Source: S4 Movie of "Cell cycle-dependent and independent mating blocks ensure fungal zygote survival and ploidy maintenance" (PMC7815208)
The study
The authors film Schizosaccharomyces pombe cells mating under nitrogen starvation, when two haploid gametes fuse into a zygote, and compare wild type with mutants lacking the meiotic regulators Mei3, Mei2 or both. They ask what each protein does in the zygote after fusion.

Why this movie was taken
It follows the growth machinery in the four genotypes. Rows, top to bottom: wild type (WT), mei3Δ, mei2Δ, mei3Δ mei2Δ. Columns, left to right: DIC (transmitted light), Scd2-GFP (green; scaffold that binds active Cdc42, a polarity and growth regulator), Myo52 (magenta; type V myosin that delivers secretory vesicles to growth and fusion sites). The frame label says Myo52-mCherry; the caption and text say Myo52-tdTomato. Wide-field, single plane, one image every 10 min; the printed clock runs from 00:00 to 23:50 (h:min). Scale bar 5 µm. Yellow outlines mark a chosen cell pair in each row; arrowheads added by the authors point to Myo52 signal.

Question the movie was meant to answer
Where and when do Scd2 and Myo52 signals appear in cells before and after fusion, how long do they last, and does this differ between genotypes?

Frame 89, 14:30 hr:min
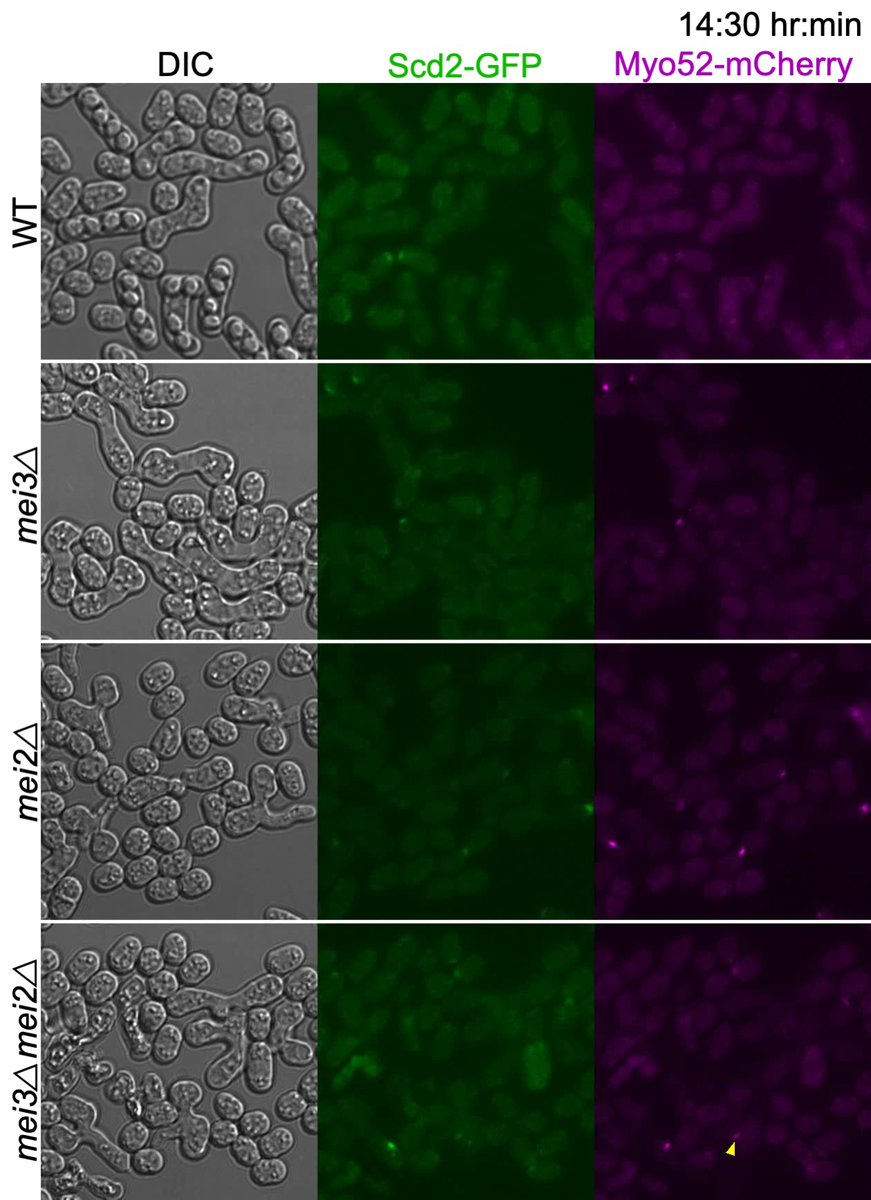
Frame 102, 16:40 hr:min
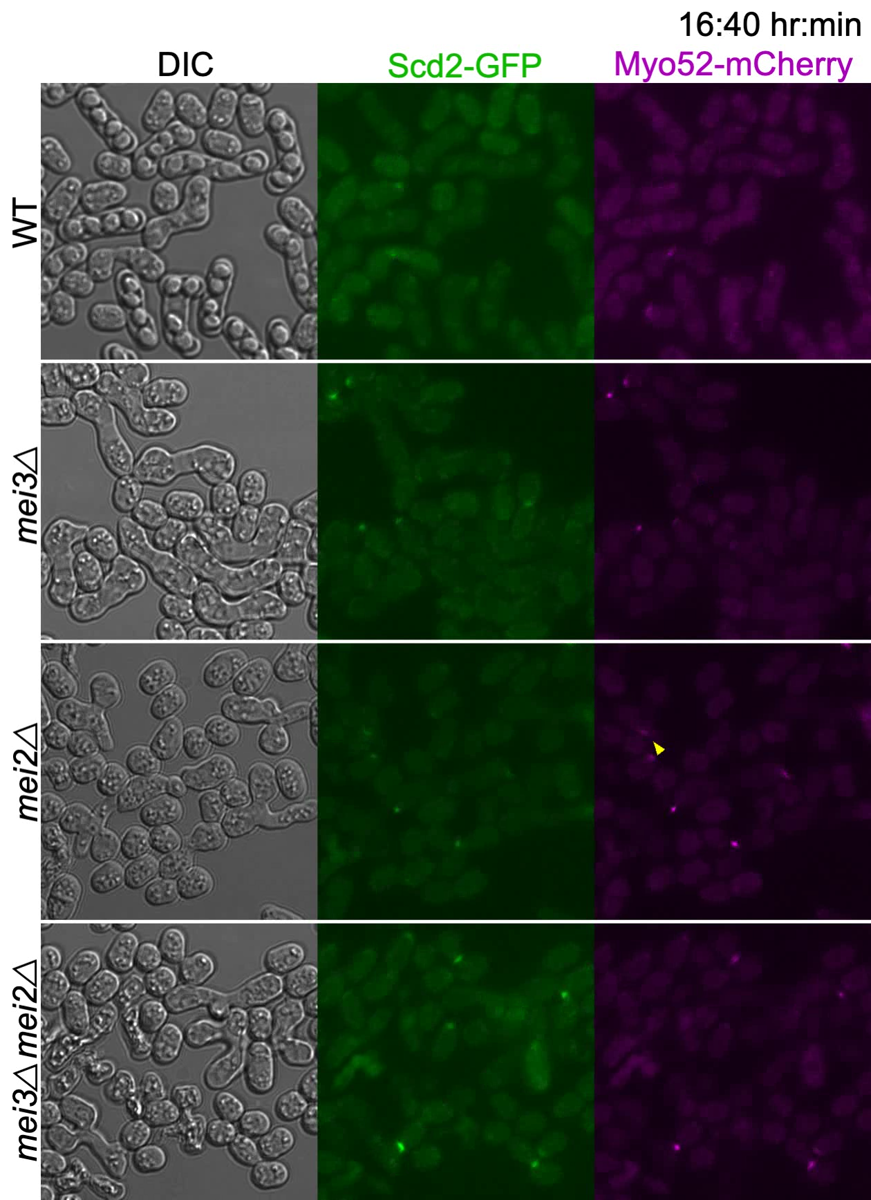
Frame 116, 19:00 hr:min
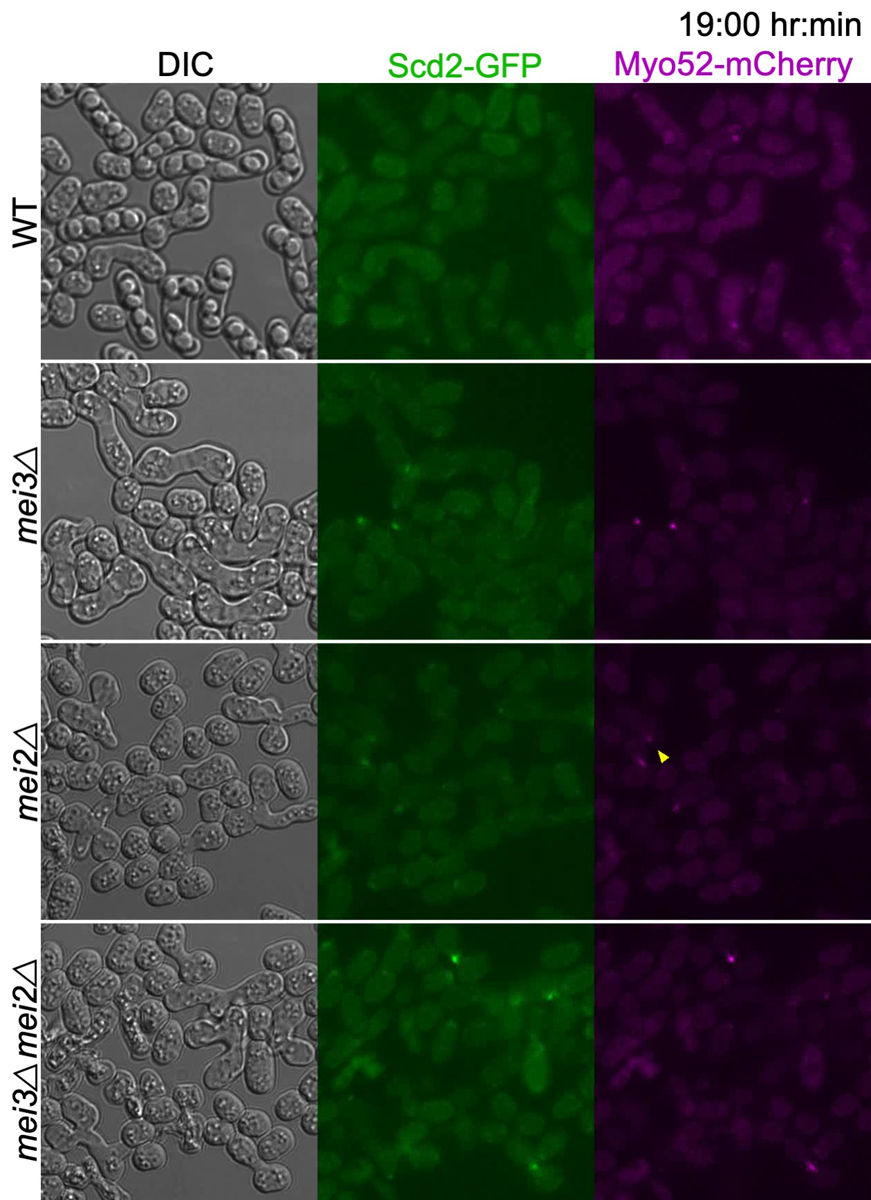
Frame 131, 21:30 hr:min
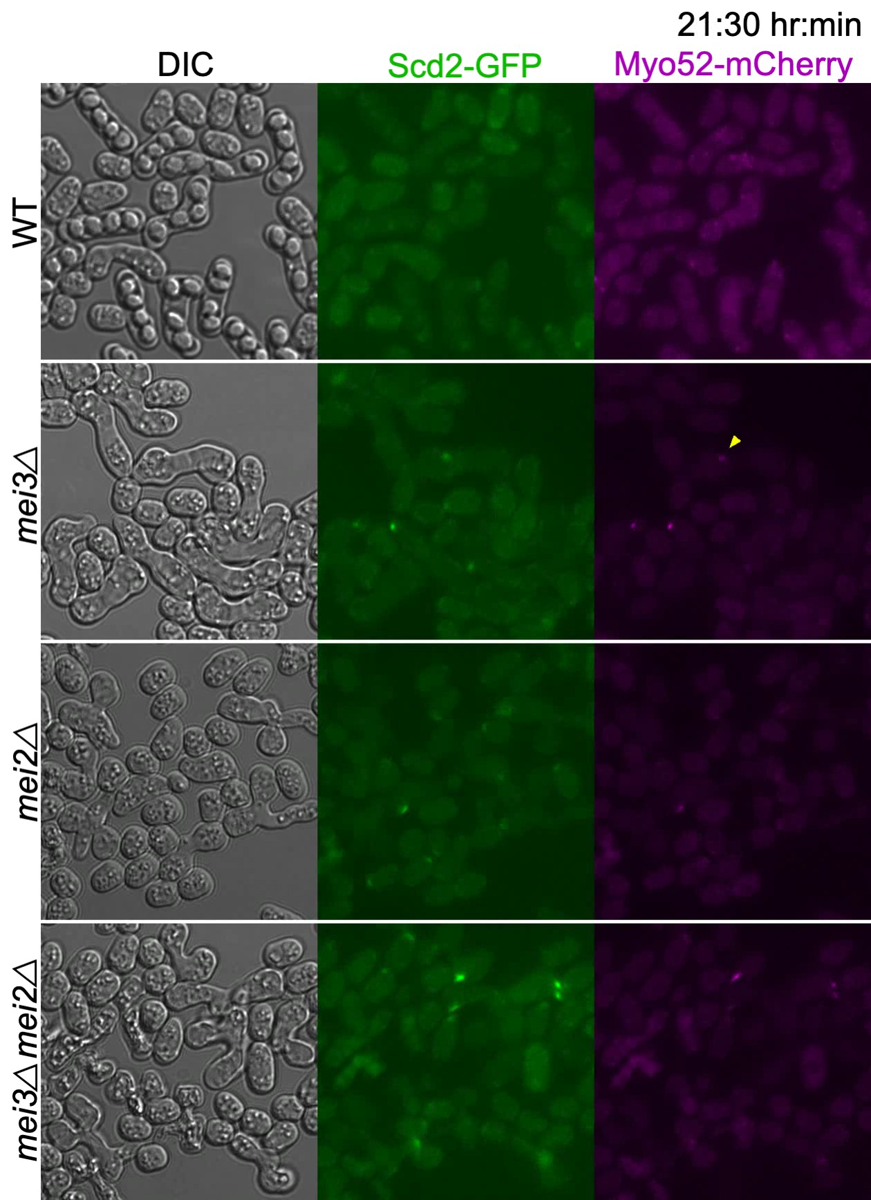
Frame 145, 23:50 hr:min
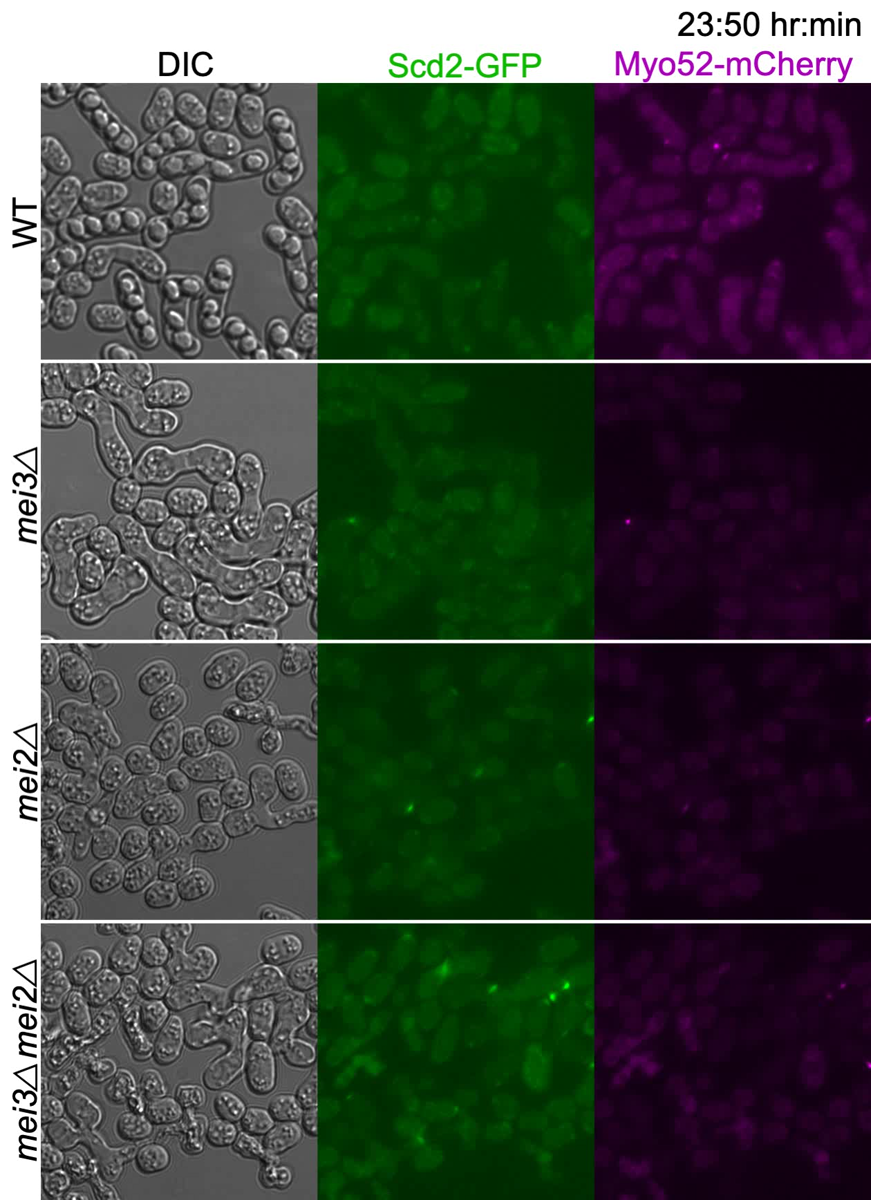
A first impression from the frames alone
Two mei3Δ zygotes hold facing polarity sites for hours without meeting, and one site survives the other's fading. Seen: paired Myo52 spots with Scd2 sit at nearly fixed separation from about 16:50 to 21:40. One dims by 22:20 while the other is still present at 23:50. One zygote grows a blunt lobe, but the gap is not closed. Inference: the zygotes sense each other well enough to aim, yet growth per unit of polarity is very low, as if these sites are stuck between exploring and committing. Persistence of the second site after the first fades suggests that it no longer depends on its partner's focus, or that pheromone is still released diffusely.

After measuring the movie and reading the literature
Two mutant zygotes' growth sites drift, not locked
Two neighbouring mutant yeast zygotes each kept a growth site for 9 hours or more, but the sites were not frozen face to face: one slid back from its tip, and both cells kept growing so that the gap between them roughly halved.

What cannot be settled comes first. The movie has no pheromone, receptor or ablation readout, so it cannot say whether these two zygotes sense each other. I tried to test coupling by comparing the two spots' intensities. They are uncorrelated (r = 0.10 and -0.08), but shifted controls reach 0.34 to 0.40, so the test decides nothing.

Fission yeast gametes explore with a mobile Cdc42 patch that settles near a partner and directs growth. mei3Δ zygotes keep making patches after fusion. The first reader saw two neighbouring mei3Δ zygotes hold facing patches at fixed distance for hours, failing to meet, and read this as aim without commitment.

The spots are real: both carry Scd2 and Myo52, well above background, in two zygotes that had each already fused. The right site runs from frame 84 to 139 (Myo52) or 144 (Scd2); the left from 93 to the end. The right dims by 22:20, rebounds once, and is lost from frame 140 while the left persists.

The geometry was misread. Spacing stays within 5.0-6.4 µm because both spots slide left. The left one leaves its projection tip and ends 3.3 µm behind it, on the dorsal side. Drift is 1 px or less, and the right spot lies on its cell edge. Meanwhile both cells advance, and the edge-to-edge distance falls from about 5.4 to 2.4 µm.

Growth tends to occur where the patch is: outline speed and Scd2 correlate at 0.53 in the left zygote (3.8% of shifted controls as high) and 0.48 in the right. Against this, parts of the left outline with little Scd2 also moved 1.7-3.5 px, and the lobe tip crept on after the focus left. This is correlation in two cells, not cause. An unfused cell lies between them and may be what either was aiming at.

The paper already says, citing this movie, that mei3Δ patches occasionally stabilise where projections form, and it plots the small growth of mei3Δ zygotes. What remains unusual is duration: 2 of 39 tracks, both in this pair, exceed 500 min, whereas Fig 1I shows none beyond about 270. Patch identity across short detection gaps is assumed, as the authors' own scoring rule allows.

Conclusion: an unusually long case of a described behaviour, seen in one pair. 'Stuck' facing sites is contradicted; mutual sensing is untested.

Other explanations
1. Mutual sensing, stuck before commitment (first reader), about 15%. For: patches on nearby ends, the right one slides toward the left zygote, both cells advance toward each other. Against the 'stuck' part: edges advance 1-2 µm and the gap roughly halves; the left focus moves away from the partner side. The sensing part is neither shown nor excluded.
2. One or both aim at the unfused round cell between them, about 20%. For: the left spot at frames 71-72 and the projection at 93-105 abut it; late right spots lie beside it. Against: the left focus later leaves it for the dorsal side. Its mating type is unknown; the strain is h90.
3. Hidden third cell, or both spots in one cell, <3%: the lobe grows continuously out of the left zygote and each spot follows its own outline. Single plane only, so z is untested.
4. Drift, misregistration or bleaching, <3%: drift 1 px or less; right spot on its edge; the left spot stays bright while the right fades. A focus change at the right end is not excluded.

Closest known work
Nearest: PMC7815208 (opened), the same movie and strain. Same: occasional stabilised mei3Δ patches and weak growth. Left as new: two neighbouring zygotes whose patches last over 500 min (2 of 39 tracks), and in 1 zygote a focus that ends 3 µm behind the lobe tip.
- PMC6070293, Khalili 2018 (opened in passages): mating patch explores, stabilises near a pheromone source, growth follows. Differs: haploid gametes and a model, patch lifetime about 60 s.
- PMC3718343 review (opened in passages): Cdc42/Scd1/Scd2 zones explore; wall synthases join only after partner choice. Differs: gametes.
- PMC10569529, PMC9027094 (abstracts only): mobile polarity sites in budding yeast.

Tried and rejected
- Intensity correlation as evidence of independence: withdrawn. Shifted controls are wide.
- My first statement that the right spot fades later than the reader said: withdrawn. It does dim by 22:20, rebounds at frame 138, and is lost from frame 140.
- A check returned no output; rerun as a check.
- A check tracker picked up panel borders; its lifetimes are not used.
- DIC-to-fluorescence registration by texture (r about 0.3) and by cell centroids (n = 10, scattered) failed; I used the right spot on its DIC edge and within-channel drift instead.
- Flat-run gap measure in a check failed; replaced by a check, checked against checks.
- Searches found no paper on facing polarity sites in two zygotes; open-access index only, so weak evidence of absence.

